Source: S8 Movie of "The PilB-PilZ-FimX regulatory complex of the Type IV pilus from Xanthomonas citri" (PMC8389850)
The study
Type IV pili are thin surface filaments that bacteria extend and retract, among other things to move over surfaces (twitching motility). The authors study proteins of the pilus machinery in the plant pathogen X. citri (PilB, PilZ, FimX and PilQ) using crystal structures, binding and activity assays, mutants and fluorescence microscopy of live cells.

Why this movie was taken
It is one of a set of time-lapses, each following one fluorescently tagged pilus protein in live cells on a surface. Here the chromosomal pilQ gene is replaced by a PilQ-msfGFP fusion in an otherwise wild-type strain. PilQ is the secretin that forms the pilus channel in the outer membrane. Green is msfGFP fluorescence, reporting PilQ; the grey image appears to be phase contrast, with dark cells. Cells are on a thin KB-agar medium slab with CaCl2. Single panel, epifluorescence microscope. The printed clock is hh:mm, from 00:00 to 03:35 over 44 frames, so about 5 min apart. Scale bar 5 µm.

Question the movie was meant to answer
Where in the cells is PilQ found over time on a surface, and how does its position relate to any cell movement?

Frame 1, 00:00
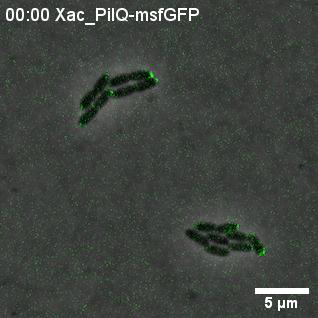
These *Xanthomonas citri* cells build Type IV pili, thin filaments of pilin assembled at the inner membrane and pushed out through a channel in the outer membrane. PilQ, the secretin tagged here, forms that channel. In Type IV pilus systems generally, the ATPase PilB drives extension, and when a pilus attaches and is pulled back by a retraction ATPase, the cell is dragged forward. In *X. citri*, PilZ and FimX are thought to regulate PilB. PilQ foci should therefore mark where pili can exit, although pili are not visible and a focus does not prove a working one. The movie asks whether these sites stay put, and whether cells move in the direction they face.

At the start, the cells sit in two small clusters, one of four and one of about seven or eight, probably descended from one or a few founders. PilQ is concentrated at cell poles, most strongly at the adjacent outer poles of two neighbours in the four-cell group and at the free tip of an outermost cell in the other. Amounts are uneven: some cells have weaker foci at both ends, and several in the larger cluster show little signal. The four-cell group's longer rods are probably nearer division. One frame cannot show movement.

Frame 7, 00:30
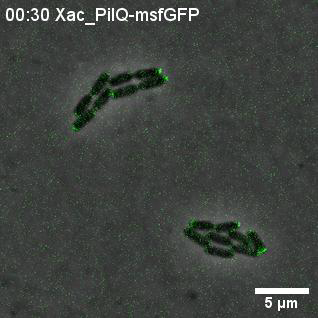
The cells of the four-cell group are growing and dividing, and their PilQ stays at the old poles. A waist appears early in one upper rod, and by 00:20–00:30 all four are clearly pinched near the middle, forming four pairs of short daughters. This supports the earlier guess that they were near division, although phase contrast cannot show whether the daughters have fully separated.

The brightest PilQ foci remain at the outer tips and at the junction where two rods meet end to end, while the constriction sites show no clear focus. Each division therefore probably gives a daughter one PilQ-bearing old pole and one new pole that has yet to acquire secretin. Secretins are generally very stable multimers, which would favour such inheritance.

The group's ends advance only about 1 µm in half an hour, gradually and in opposite directions, as expected from elongation pushing the cells apart. The larger cluster also stays together, its tip focus still in place. No cell has twitched away, so polar PilQ alone does not produce movement.

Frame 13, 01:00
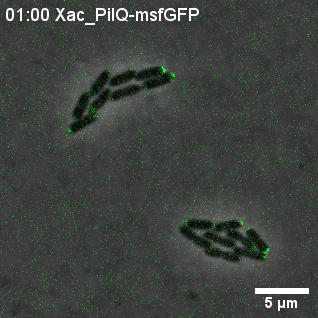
The divided daughters are separating, and PilQ is now changing at several poles. In the upper group, the lowest daughter swings slightly out of line with its sister, so their facing ends sit side by side. This suggests that the cells are no longer held rigidly together. Signal at this division site rises above the cell-body level by 01:00, on both facing ends. Newly made secretin is probably being assembled there, although redistribution of existing PilQ is possible and the signal is still close to the noise. The other division sites show no comparable foci, so timing may differ between cells. In *Myxococcus xanthus*, most new-pole PilQ also appears only after cytokinesis [PMC10653833].

Old poles change too. The lowest daughter's outer-pole focus has roughly doubled since the start, so an old pole can go on gaining PilQ. The focus at the end-to-end junction fades over the same half hour, while the two bright adjacent poles keep theirs. In the larger cluster the tip cell also brightens at its other end, from about 00:40, making it bipolar. The upper group's two ends advance only about 0.6 µm each in opposite directions, and the larger cluster also expands slightly. This fits growth and pushing, with no cell twitching away.

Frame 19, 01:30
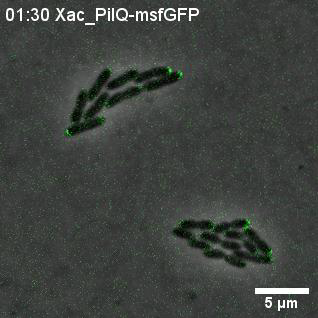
The larger cluster is now dividing: about four of its inner and lower-edge rods pinch into pairs of short daughters between about 01:05 and 01:20, and waists begin to show in upper-edge rods by 01:30. The constrictions carry no clear PilQ foci. This again suggests that the secretin accumulates at a new pole only after the septum has formed. PilQ stays concentrated at outer poles. The tip cell's rear end comes to lie against the free end of an upper-edge cell, so the bright spot there is probably shared by two poles, while the original tip focus dims.

In the upper group, the daughters are elongating again. The lowest one lengthens from about 2.5 to 3.3 µm and slides alongside its sister, its old-pole focus barely shifting while its new pole advances. PilQ persists at that new pole through 01:30, strengthening the case for new secretin being assembled there and making this cell bipolar, though weakly. The sister's facing-end signal does not persist clearly. The focus at the old end-to-end junction has meanwhile sunk to the cell-body level, although the group's outer poles remain bright. PilQ at a pole is therefore not always kept, and general bleaching does not explain so local a loss.

The sliding is gradual and matches growth, so pilus pulling is not needed to explain it.

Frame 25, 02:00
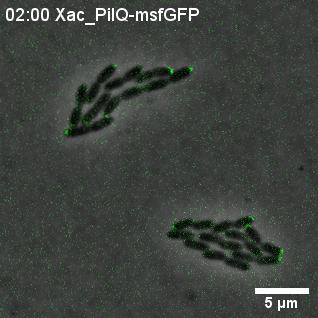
The upper group has entered a second round of division about 90 minutes after the first. At least five of its eight rods are clearly pinched by 02:00, while the lowest is still elongating, to about 4.2 µm. In the other cluster, upper-edge and outer-tip cells now pinch, after their inner neighbours, so the cells divide out of step. The bipolar tip cell divides around 01:50 and leaves each daughter one PilQ-bearing pole.

PilQ still sits mainly at old outer poles and is not consistently enriched at the new constrictions. In the upper group, one of the two bright adjacent poles advances about 1 µm while its neighbour's focus barely moves. The reason lies in the neighbour's growth: that rod, which bears one of the brightest foci in the field, has almost stopped elongating at about 3.2 µm, while the rods around it lengthen and divide. Both foci stay polar as the cells slide past one another, so PilQ travels with its cell end. Growth and division along the lower row probably push the advancing cell forward.

The lowest cell's new-pole signal falls by about a third but stays a little above the cell-body level. From about 01:55 it lies where the cell meets a neighbour's end, so its owner is uncertain. The clusters expand slowly, with no twitching.

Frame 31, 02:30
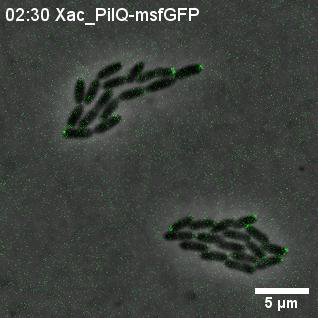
The upper group is nearing the end of its second round of division, and its newly separated daughters are pivoting apart as they grow. The lowest rod pinches by about 02:10–02:15 and then bends at the division site, leaving two daughters. One keeps the strong old-pole focus, and the new constriction gains no clear focus. The other carries weak PilQ at its far end through much of the interval. An inner rod is later still, with only a faint waist by 02:30. The upper-row rod with the bright pole does not divide at all: it stays about 3.2–3.3 µm long and looks thinner and less dark than its neighbours, as if its growth has stalled, although its polar PilQ remains bright.

Along the upper edge, short cells tilt out of line with their sisters, probably because crowded rows buckle once the division sites become flexible. The leading cell advances another 1 µm with PilQ on its front pole, more than its own elongation of about 0.4 µm, so cells behind it probably push as well. Its rear ends up against the stalled rod's PilQ-bearing pole, which has barely moved. This steady creep could come from growth alone, though weak pilus pulling cannot be excluded.

The other cluster widens slightly, with its main polar foci retained. PilQ still follows individual poles, without twitching.

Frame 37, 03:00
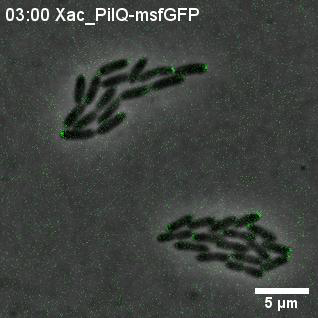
The upper group finishes its second round of division when a last inner rod separates into two by about 02:40, giving fifteen cells from eight. Most rods then lengthen, their sisters move further apart, and no other clear constriction appears. The exception is the stalled upper-row rod: it stays near 3.1 µm, keeps thinning and still does not divide, yet PilQ remains on its pole. Polar PilQ thus outlasts growth in this cell.

The leading cell grows by about 0.2–0.3 µm, to about 2.7 µm, while its rear stays beside that stalled pole, so elongation accounts for most of its front pole's advance. In the row below, a rod without strong PilQ at its front moves forward slightly more as it elongates, perhaps also pushed by the growing cell behind. This weakens the case for pilus pulling.

The cell at the group's lower corner also elongates, its old-pole focus remaining at the very tip. In the other cluster, a lower-edge rod pinches about 100 minutes after the division seen there around 01:10, with no stable focus at its waist. PilQ persists at two outer tips, where adjacent poles may share the signal. A weak focus at an inner end-to-end junction is brighter at 03:00 than half an hour earlier, which may be slow accumulation, but it fluctuates. Still, no cell twitches away.

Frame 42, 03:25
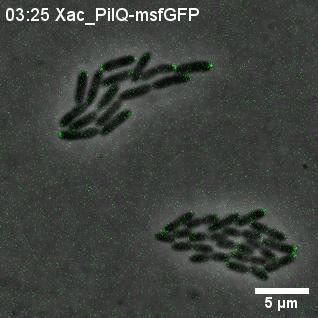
The larger cluster enters another wave of division. At least four inner and lower-edge rods pinch into short pairs by 03:25, some showing waists from about 03:10, while most upper-edge rods only lengthen. Inner and lower-edge cells also led the previous wave, so the cluster seems to keep its staggered timing, perhaps because sister lineages inherit similar cycle phases. The new waists carry no consistent PilQ focus, and the secretin stays at the two adjacent outer tips. A weak focus recurs at the same inner end-to-end junction, fluctuating in strength; whether it is a small polar pool already present or slow new assembly cannot be told.

In the upper group, rods elongate without clear new constrictions. The leading cell grows from about 2.7 to 3.0 µm, which accounts for its PilQ-bearing front advancing by about the same amount once the slight drift of the field is allowed for. The focus at its rear junction, which belongs to the stalled rod, barely moves; that rod is still about 3.1 µm long and paler than its neighbours. Growth still explains the displacement, and no cell twitches away.

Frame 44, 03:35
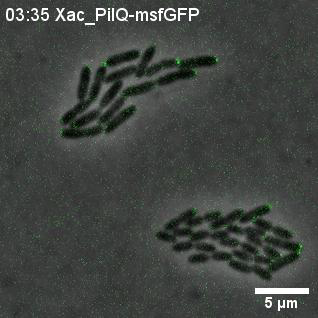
The larger cluster's second wave of division spreads to its upper edge: the second rod along it, still a single cell at 03:25, pinches by 03:30 and forms two short cells by 03:35. Again PilQ gathers at no consistent spot at the waist, while the two adjacent outer tips keep theirs.

Most of the upper group's rods are still lengthening. The leading cell reaches about 3.4 µm with PilQ at its tip and a bright focus at its rear junction, on the pole of the stalled rod, which ends undivided. Most of the apparent upward shift is field drift, leaving only slight expansion by growth. The lower-corner focus dims in these last frames, too briefly to tell a lasting loss from a fluctuation.

The rod in the row below now shows weak PilQ at its front, so it is no longer a clean example of movement without polar PilQ.

Over 3.5 hours, PilQ stays mainly at cell poles, follows them through growth and division, and builds up slowly, if at all, at new ones. Individual poles can gain or lose it: the lower-corner pole brightened in the first hour, while the early end-to-end junction lost its focus. No cell twitches, so polar PilQ is not sufficient for movement here; whether these sites carry active pili remains unseen.

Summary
*X. citri* assembles PilQ into the outer-membrane channel through which Type IV pili leave the cell. Here PilQ gathers mainly at some cell poles and is passed on as cells grow and divide. At 00:00 the strongest foci mark outer tips of both clusters, while many cells have little signal. The upper four cells pinch by 00:20–00:30. Seven of their eight daughters divide again between about 01:45 and 02:40, ending as fifteen cells. The eighth, which bears one of the brightest PilQ poles, stops elongating at about 3.2 µm after 01:30, thins and never divides. The larger cluster goes from eight to about sixteen cells between about 01:05 and 02:00 and divides again from about 02:50 to the end.

New waists gain no consistent PilQ focus. Many divisions therefore probably leave daughters with unequal amounts, although the bipolar tip cell gives each daughter a PilQ-bearing pole around 01:50. Growth pushes rows outward, and crowded sisters slide and pivot after division. The upper group's leading PilQ-bearing pole advances about 4.5 µm by 03:00, gradually, while its bright neighbour lags because that cell stalls. No cell twitches away.

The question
The movie answers partly. It shows clearly that PilQ is mostly polar, uneven between cells, and often kept at the same outer pole for hours. Compare 00:00, 01:00, 02:00 and 03:00, especially the two adjacent upper poles and the larger cluster's outer tips. Amounts do change: the lower-corner pole about doubles by 01:00 and dims at the very end, while the end-to-end junction loses its focus by about 01:30.

The link to movement remains open. PilQ rides at the leading cell's front, but its advance is slow and largely explained by elongation and pushing; field drift adds to the apparent advance after 03:00. Polar PilQ is thus not sufficient for twitching here. The fusion strain itself is not immobile: in the paper's bright-field movie S4 of PilQ-msfGFP cells, separate cells lie ahead of a spreading front and change place within ten minutes. Five-minute intervals here could still miss brief movements, and pili are not visible.

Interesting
1. Poles may differ lastingly in pilus capacity. Some poles stay bright for hours, one gains PilQ and one loses it, while many descendants have weak signal. In *Myxococcus xanthus*, new poles usually show PilQ about 20 minutes after cytokinesis and fill over 60–90 minutes [PMC10653833], and in *Pseudomonas aeruginosa* it is recruited to future division sites [PMC5285504]; most new poles here do neither clearly. I am fairly confident of the inequality, less of its cause. Pulse-labelled PilQ in a HaloTag fusion, lineage tracking and pilus labelling could separate inheritance from new assembly and test function.

2. A cell can keep bright polar PilQ after it stops growing. The upper-row rod stays 3.1–3.3 µm long from 01:30 to 03:25 and becomes thinner and paler, while adjacent rods grow and divide, yet its pole stays marked. This may be starvation, damage, chance arrest or cell death, with the stable secretin left in place. Confidence in the arrest is high, in the cause low; a viability dye and many lineages would show whether high PilQ and arrest are linked.

3. Division is staggered in both clusters. The upper group's second round spreads over almost an hour, and inner and lower-edge cells of the larger cluster lead its upper-edge cells in both waves. Sisters may inherit similar cycle phases, or position may matter. Confidence is moderate with two clusters; tracking many microcolonies from single founders would test it.

